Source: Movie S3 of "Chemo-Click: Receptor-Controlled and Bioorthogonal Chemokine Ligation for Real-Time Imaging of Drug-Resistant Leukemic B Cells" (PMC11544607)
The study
The authors attach reactive chemical groups to two human chemokines, CXCL13 (ligand of receptor CXCR5) and CXCL10 (ligand of CXCR3), and test whether the pair can be used to label leukemic B cells according to the receptors they express.

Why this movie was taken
It films live WSU-NHL cells, a human B-cell line from a patient with refractory disease that expresses both receptors. Cells received hCXCL13-5 (440 nM; green), a CXCL13 carrying a tetrazine-quenched BODIPY dye designed to fluoresce after reacting with BCN, and hCXCL10-BCN (1 µM), its reaction partner. The movie list says hCXCL13-5 was given first; the text says coaddition. Red is CellMask Deep Red, a membrane marker. A cyan channel is also visible; the paper text does not say what it reports. Single-panel fluorescence microscopy, 63 frames; the printed clock runs from 0 to about 15 min 38 s, so roughly 15 s per frame. Scale bar 10 µm.

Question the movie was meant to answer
Does green fluorescence in these cells change over time with the two chemokine conjugates, and if so when and where?

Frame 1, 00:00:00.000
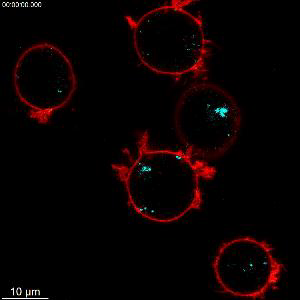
These WSU-NHL cells are malignant B cells carrying two chemokine receptors, CXCR5 and CXCR3, both G-protein-coupled. Chemokine binding normally activates Gi signalling that steers migration, and occupied receptors can then enter endosomes. In HEK293 cells, CXCR5 internalises through GRK phosphorylation and clathrin without needing β-arrestin (PMC12859505); CXCR3-A also internalises after 10 minutes of CXCL10, though only by about 20% (PMC9198273). The experiment uses this recognition to bring two reactants together: CXCL13 carries a BODIPY quenched by tetrazine, and CXCL10 carries BCN, which should consume the tetrazine and restore fluorescence. Cells binding both ligands would concentrate the partners at their surface or in shared endosomes, although reaction in the medium is also possible.

At the start, no activated BODIPY is evident at the membrane or inside any of the five cells, so little or no product has accumulated to a detectable level. The cells are rounded, about 12–15 µm across, with continuous CellMask-stained membranes. Four extend ruffles or finger-like protrusions, often gathered on one side, which suggests an active cortex and perhaps some polarity. The fifth has a fainter, broader membrane outline, possibly because it sits at a different focal height. The unidentified marker already labels intracellular puncta, clustered most strongly in the two touching central cells; these are probably vesicles, perhaps endolysosomal, but their identity is unproven. Their presence alone does not show chemokine uptake.

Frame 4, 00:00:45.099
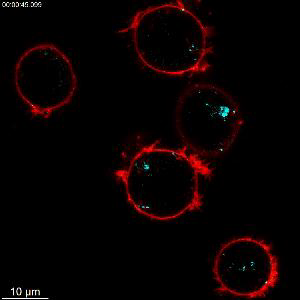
The cells are reshaping their actin-rich cortex within seconds, but BODIPY activation is still not convincingly detectable at the membrane or inside. In the lower of the two touching cells, the tall protrusion away from its neighbour shortens over successive frames and the angular membrane beside it rounds out, while the tuft near the contact persists. The isolated cell nearest the upper one loses much of its tuft, and the upper cell's stubby projection gives way to a thin, finger-like one. Such turnover probably reflects local actin assembly and contractility. It is not yet known whether chemokine has reached these cells, so the ruffling may be their resting behaviour and cannot be attributed to Gi signalling.

The largest group of marked puncta stays in one region but rearranges, consistent with vesicles held near a perinuclear organising centre, although the nucleus is not labelled. Smaller puncta near the cell edges shift or leave the focal plane. Some of these overlap CellMask signal, so they may be endocytic vesicles carrying surface membrane, but this does not show chemokine uptake.

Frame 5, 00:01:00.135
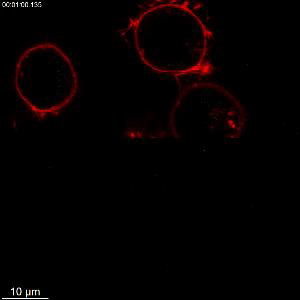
The upper cells keep remodelling their membrane, but this frame cannot test chemokine activation. The scan stops abruptly partway through the central pair, so the missing cells have not died or detached. The unidentified vesicle marker is absent even from the cells that were imaged, so its channel was probably not recorded. BODIPY may be missing for the same reason, and its absence is uninformative here.

In the uppermost cell, short protrusions have gathered along the top and a compact tuft persists at the lower flank. A thin strand now runs toward the cell below, possibly a filopodium or retraction fibre. The fainter central cell shows CellMask-bright bodies inside, close to where the marked cluster was. They could be endocytosed surface membrane in that vesicle-rich region, or membrane folds brought into view by a focus shift.

The interruption may mark a pause to add reagent: two companion movies of this study go dark in the same way before BODIPY signal rises. If so, the first 45 seconds are a pre-addition baseline, and the ruffling seen then needs no chemokine.

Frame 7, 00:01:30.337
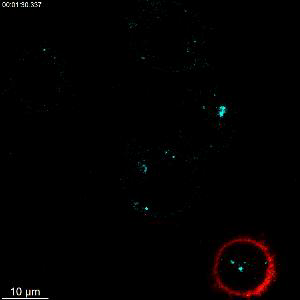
The malignant B cells have kept their vesicle compartments through the interruption, which included a completely dark scan at 1:15. The unidentified marker is back in all five cells, confirming that its absence at one minute was a recording gap rather than vesicle loss. In the fainter central cell it forms a compact cluster about 2–3 µm from where the CellMask-bright bodies lay. Both probably belong to one crowded endosomal region, but the two markers were seen 30 seconds apart, so overlap is untested. The lower touching cell holds several separate groups near its edge.

CellMask now appears only in the lowest part of the scan, so the missing outlines above do not mean lost membranes. The lowest cell is intact, with a thicker, ruffled membrane on the side facing away from the others, probably a region of active cortex. Its interior puncta sit apart from this rim.

No distinct BODIPY signal has emerged there. Elsewhere its absence remains weak evidence, since that channel may also be interrupted. A full stop in recording for one scan fits a deliberate pause for reagent addition, but no addition is seen.

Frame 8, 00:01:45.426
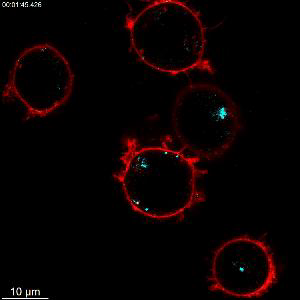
All five malignant B cells come through the interruption intact and still ruffling, with no sign of CXCL13–CXCL10 activation. CellMask again outlines every membrane, confirming that the dark outlines at 1:30 were a recording gap. No distinct BODIPY signal marks the membranes or interiors. A few edge puncta look whitish, but overlap with the other markers could explain that.

The lower touching cell now carries tufts and short fingers on several sides, and the lowest cell has a small tuft opposite its ruffled rim. This suggests ongoing actin remodelling, though the gap hides when they formed. The thin strand between the uppermost and fainter central cells persists.

The central cell's vesicle cluster stays near one side with little CellMask overlap, weakening my idea that the earlier CellMask-bright bodies belonged to it. In the lower touching cell, two puncta lie just beneath the membrane near its neighbour, where they could be peripheral endosomes or vesicles arriving from inside.

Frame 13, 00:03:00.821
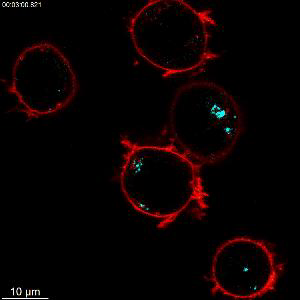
The lower touching cell is moving its protrusive activity around its surface, while BODIPY activation remains undetected. Its contact-side tuft swells, then shrinks. Its far-left flank smooths as a ruffle on the opposite side builds steadily from about 2:15 into the cell's largest, and a finger at its base lengthens and tilts. The uppermost cell also loses its left tuft and gains a new one on its upper right. Probably local actin assembly is shifting, but with no known addition time this cannot be called a chemokine response.

The fainter central cell's vesicle cluster loosens into lobes, and a second group appears beneath it at 2:45 and persists, through vesicle transport or movement into focus. The lower touching cell's two contact-side puncta vanished within 15 seconds, so they were mobile or just grazing the focal plane. CellMask specks now lie among both cells' clusters, again favouring endosomes carrying surface membrane, which my last note had doubted. Scattered whitish puncta come and go, so they are not evidence of activated BODIPY.

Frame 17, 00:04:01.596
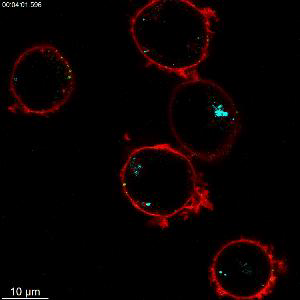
The B cells now give the first plausible sign of CXCL13–CXCL10 activation, and it begins at the plasma membrane. By 4:01 BODIPY-like specks coincide with CellMask along one flank of the isolated cell and on the outer flank of the lower touching cell, with a weaker rise along the lowest cell's flank. At most, faint hints preceded them at 3:46. The central cell shows only a faint edge speck, and the uppermost cell has no convincing rise yet. This shared onset comes about two and a half minutes after the recording gap. If reagents were added then, the delay would cover mixing, binding and enough reaction to be seen. Sparse spots would fit chemokines paired at receptor clusters or early endocytic pits. Binding to surface glycosaminoglycans, or product formed in the medium and then captured, could look the same, so persistence must be tested.

In the isolated cell, a very faint signal also lies just beneath the spotted flank, too close to the membrane to count as uptake. The marked vesicle clusters show no clear BODIPY gain. The central cell's second group fades by 3:46, so it was more transient than I suggested. Ruffling continues: the uppermost cell builds a broad protrusion toward the central cell, while the lower touching cell's upper-left tuft shrinks to a fragment that looks detached in this plane.

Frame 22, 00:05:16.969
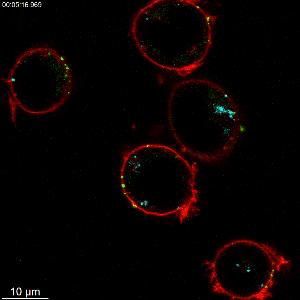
BODIPY activation is now established at the B-cell surface, because the sparse specks persist and multiply. On the lower touching cell's outer flank, one spot becomes a row of four or so by 4:46 and holds its place, and the isolated cell's flank brightens similarly. The uppermost and lowest cells gain weaker spots by 5:17. Such fixed spots suggest product held in receptor clusters or early endocytic pits, although capture by surface glycosaminoglycans still fits. A larger spot appears just outside the central cell's rim, perhaps on a protrusion or as captured aggregate.

A faint BODIPY haze also builds inside the isolated, central and uppermost cells, within the vesicle-containing cytoplasm and not the dark, probably nuclear, region. This may be early uptake into small endosomes, but the marked clusters still show little clear BODIPY.

The central cell's second vesicle group returns, then dims, so it probably moves through the focal plane. The lower cell's large ruffle shrinks as its BODIPY spots strengthen on the opposite flank; other cells carry spots beside ruffles, so the two are not consistently linked.

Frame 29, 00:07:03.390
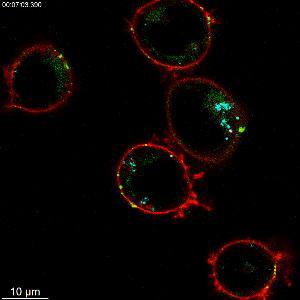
BODIPY now accumulates mainly inside the B cells, while their surface spots mostly hold position. The cytoplasmic haze strengthens steadily in the isolated, uppermost and central cells, and becomes clear in the lower touching cell by about 6:33. The lowest cell stays faint inside, although its flank spots sharpen into a row. Signal remains excluded from the large, probably nuclear, regions.

Surface activation followed by internal gain fits receptor-mediated uptake, but no bright spot is seen leaving the membrane. The fine-grained haze may be many small endosomes, or dye spreading into internal membranes; activation inside the cell is also possible. In the central cell it lies mostly beside the marked vesicles, so delivery to them remains unproven.

That cell's second vesicle group persists from 5:32, then breaks into separate puncta by 6:48, suggesting vesicle dispersal beyond the focal drift I proposed. Its external BODIPY spot also grows. The lower touching cell's tuft thins into separate fingers while its opposite-flank spots stay put.

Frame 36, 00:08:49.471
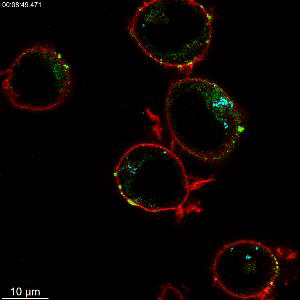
The B cells keep accumulating activated BODIPY both inside and at the surface. In the central cell the haze strengthens and spreads around the marked vesicles toward the outer edge, while its rim gains fine specks from about 8:04. Continued uptake or ongoing activation inside could both explain this. The haze now surrounds the marked cluster without clearly filling it, so the cargo may be in other compartments.

The uppermost cell gains surface spots facing the central cell from 7:34, and the lowest cell's row lengthens. Established spots on the isolated and lower touching cells grow but stay centred within about 0.2 µm of the CellMask line. That is too close to tell receptor clusters, shallow endocytic pits and bound aggregates apart.

The central cell's second vesicle group shrinks to a compact remnant by 8:04, so its earlier scattering was not lasting dispersal. The lower touching cell rebuilds a long, pointed protrusion within about 45 seconds, and from 8:04 an upright sheet of membrane stands in the gap beside the central cell, so the cortex remains active. A sixth cell or cell tip enters the imaged plane at the field's edge at 8:34, first as ruffles and then as a small membrane ring. It is probably settling, and it shows no clear BODIPY yet.

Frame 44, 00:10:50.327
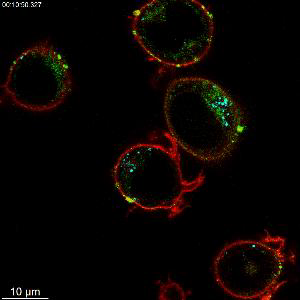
The B cells keep adding activated BODIPY in their vesicle-rich cytoplasm, while spots at the surface vary. In the central cell the haze grows denser and grainier, mostly after about 10:05, as its marked cluster loosens into separate puncta by 10:50. BODIPY now lies between these puncta, so the two compartments intermingle more than my last note suggested. That would suit cargo in neighbouring endosomes, but it does not show shared vesicles. The lowest cell's internal BODIPY patch now overlaps faint CellMask, consistent with surface membrane and product entering together.

The uppermost cell gains a large surface spot by 9:49 that persists, and the isolated cell gains specks on its opposite flank. In the lower touching cell, the topmost of the flank spots dims from about 9:20. A faint remnant stays at the same place, at the outer edge of the membrane, so the spot has more probably left the focal plane than been internalised.

That cell's upright sheet beside the central cell collapses by about 9:34, and a new protrusion rises along its neighbour by 10:35, probably through renewed local actin assembly.

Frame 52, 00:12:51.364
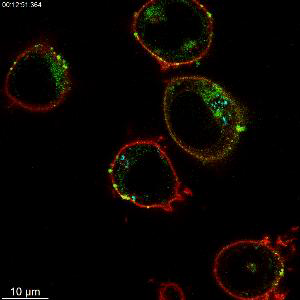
The B cells now gather internal BODIPY into denser compartments. In the central cell, a compact patch appears beside the marked vesicles at about 11:50 and stays there, standing out from the haze. The uppermost cell's two cytoplasmic patches and the lowest cell's central one also tighten by 12:51. Endosome fusion or clustering near an organising centre could concentrate the product this way, though Golgi or other internal membranes holding dye remain possible. The central patch contains little of the unidentified marker, so delivery to those vesicles is still unproven.

The lower touching cell withdraws its largest protrusion by 11:35 and its contact-side tuft by 12:36, while its centre shifts about 1 µm away, leaving a gap from its neighbour; contraction with reduced actin assembly could explain this. On its opposite flank, the topmost BODIPY spot returns to the same place by 11:20, so it had mainly left the focal plane, and a further lasting spot appears at about the same time. Marked vesicles again sit just inside the flank spots, as they have on and off for minutes, without visible transfer. In the lowest cell, one flank spot becomes brighter than the rest of its row. The uppermost cell's large spot vanishes only in the last 15 seconds, through shedding, uptake or defocus.

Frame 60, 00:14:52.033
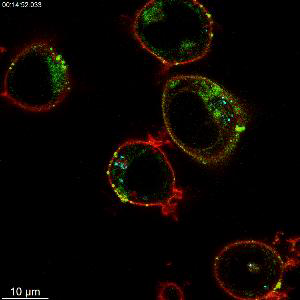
The B cells are distributing internal BODIPY across several compartments rather than one store. In the central cell, the haze breaks into distinct patches around the marked vesicles, while that vesicle cluster thins to scattered small puncta. CellMask strengthens at and among these puncta, which suggests that surface membrane is reaching this region. A fine BODIPY- and CellMask-positive line, faint near 13:06, traces more of the probable nucleus by about 13:51. If this is nuclear envelope or adjoining ER, some dye may be in internal membranes rather than in chemokine-carrying endosomes. A change in the optical section could also reveal it, because this cell's outline has widened and sharpened as the movie runs.

In the lowest cell, the brightest flank spot slides about 2.5 µm along the membrane between 13:21 and 14:37 and brightens, while the rest of the row fades, and it settles beside ruffles. Its stepwise path shows one spot moving rather than one lost and another gained. Cortical flow could sweep bound clusters together, as in antibody capping, but rotation of the cell could also carry it.

The lower touching cell regrows its contact-side tuft by 14:37, reaching its neighbour again, so the withdrawal was temporary. By 14:52 BODIPY thickens just inside its flank spots, consistent with local uptake, although no spot is seen crossing the membrane.

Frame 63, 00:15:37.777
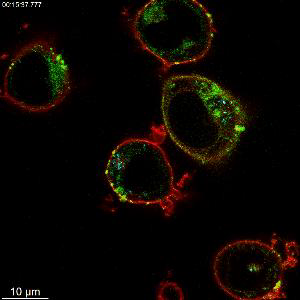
The B cells end the movie still gaining activated BODIPY, with no plateau. Total BODIPY in the field rises by about 14% from 14:52, much of it in the last scan, mostly in the central and isolated cells. CellMask rises only about 4%, so general brightening explains little of this, although a deeper section of the central cell may add some. In the lower touching cell, the BODIPY beneath its lower flank resolves by 15:22 into a patch with little CellMask, just inside a persistent surface spot. This is the best local hint of uptake so far, though no spot is seen crossing the membrane.

The central cell's compact patch persists between marked puncta, while the line around its probable nucleus is fainter by 15:37 but still partly visible, so it neither proves nor excludes dye in nuclear envelope or ER. The lowest cell keeps its bright flank spot. The lower touching cell also extends a finger by 15:07 and compacts its contact-side tuft. Since the start it has shifted about 5.5 µm away from its main ruffles, roughly toward its BODIPY-spotted flank, so it may be slowly crawling.

Overall, activation appears at the surface between about 4:00 and 4:45. Clear cytoplasmic signal follows within roughly 45–135 seconds in four cells; in the isolated cell the two cannot be separated. This order fits binding followed by uptake, but the movie alone cannot prove dependence on CXCR5 and CXCR3.

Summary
WSU-NHL cells carry CXCR5 and CXCR3, so CXCL13-tetrazine-BODIPY and CXCL10-BCN could meet at their surface or in shared endosomes, where BCN should consume the tetrazine and unquench the dye. From 0:00 to about 3:45 the five cells ruffled actively with no convincing BODIPY signal. An imaging interruption at 1:00–1:30, fully dark at 1:15, probably marks reagent addition, since companion movies show similar gaps. By 4:01 sparse BODIPY spots lay on the plasma membrane of three cells, and on all five by about 4:45. A cytoplasmic haze followed, clear in most cells between 5:15 and 6:20, and grew denser to the end. After about 11:50 it gathered into patches, consistent with cargo concentrating in endosomes or dye held in internal membranes. Probable nuclei stayed dark. Many surface spots held their places for minutes; others vanished, left the focal plane or moved, and the central cell's rim gained BODIPY broadly. At 15:37 signal was still rising, strongest inside the central cell and weakest inside the lowest. Protrusions kept growing and retracting, the lower touching cell shifted about 5.5 µm, and a sixth cell entered the plane at 8:34.

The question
Yes, BODIPY fluorescence increases, and the movie answers when and where fairly clearly, but the cause only partly. At 0:00 there is no evident product; 1:30 is unreliable because channels were interrupted. Surface spots begin around 4:01, about two and a half minutes after the gap. The 5:17 frame shows them established with faint internal signal, 10:50 shows strong cytoplasmic accumulation, and 15:37 shows dense patches plus persistent surface signal. In four cells clear cytoplasmic signal trails the surface by about 45–135 seconds, which fits surface activation followed by uptake, but no spot was seen crossing the membrane. The isolated cell's outline stays the same size while its haze grows many-fold, so focus drift does not explain the rise; in the central cell, whose outline widens, it may add to it. In the study's companion movie, probably of Raji cells treated alike, only scattered surface spots appear from about 9:45, with little internal haze by 15:33. This favours a cell-type difference and argues against indiscriminate capture, although matching display settings are not known. Without single-conjugate, receptor-blocked or receptor-negative controls, the movie cannot show that the signal requires BCN, CXCR5 or CXCR3.

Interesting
1. In the isolated and lower touching cells, surface BODIPY favours the flank over the cytoplasm-rich side. The lower touching cell's major ruffles lie opposite, and it drifts about 5.5 µm roughly toward the spotted flank. Receptors, uptake or motility may be polarised. Moderate confidence in the pattern, low in the cause. Test: image tagged CXCR5, CXCR3 and actin in 3D.

2. In the central cell, the marked vesicles are neither clearly enriched in BODIPY nor free of it: late signal at the puncta is similar to that just around them. CellMask at the puncta more than doubles while the cluster loosens. Endocytosed membrane may be reaching this region, with cargo mostly in neighbouring compartments. Low to moderate confidence, because the vesicles are near the resolution limit and the optical section changes. Test: Rab5, Rab7, LAMP1 and Golgi markers, with untreated cells.

3. The lowest cell's brightest flank spot slides about 2.5 µm along the membrane between 13:21 and 14:37, brightening as the rest of its row fades. Ligand-bound receptors may be swept together by cortical flow, as in capping. Moderate confidence in the movement, low in the cause, because the cell could be rotating. Test: fast volumetric tracking with actin or myosin inhibition.

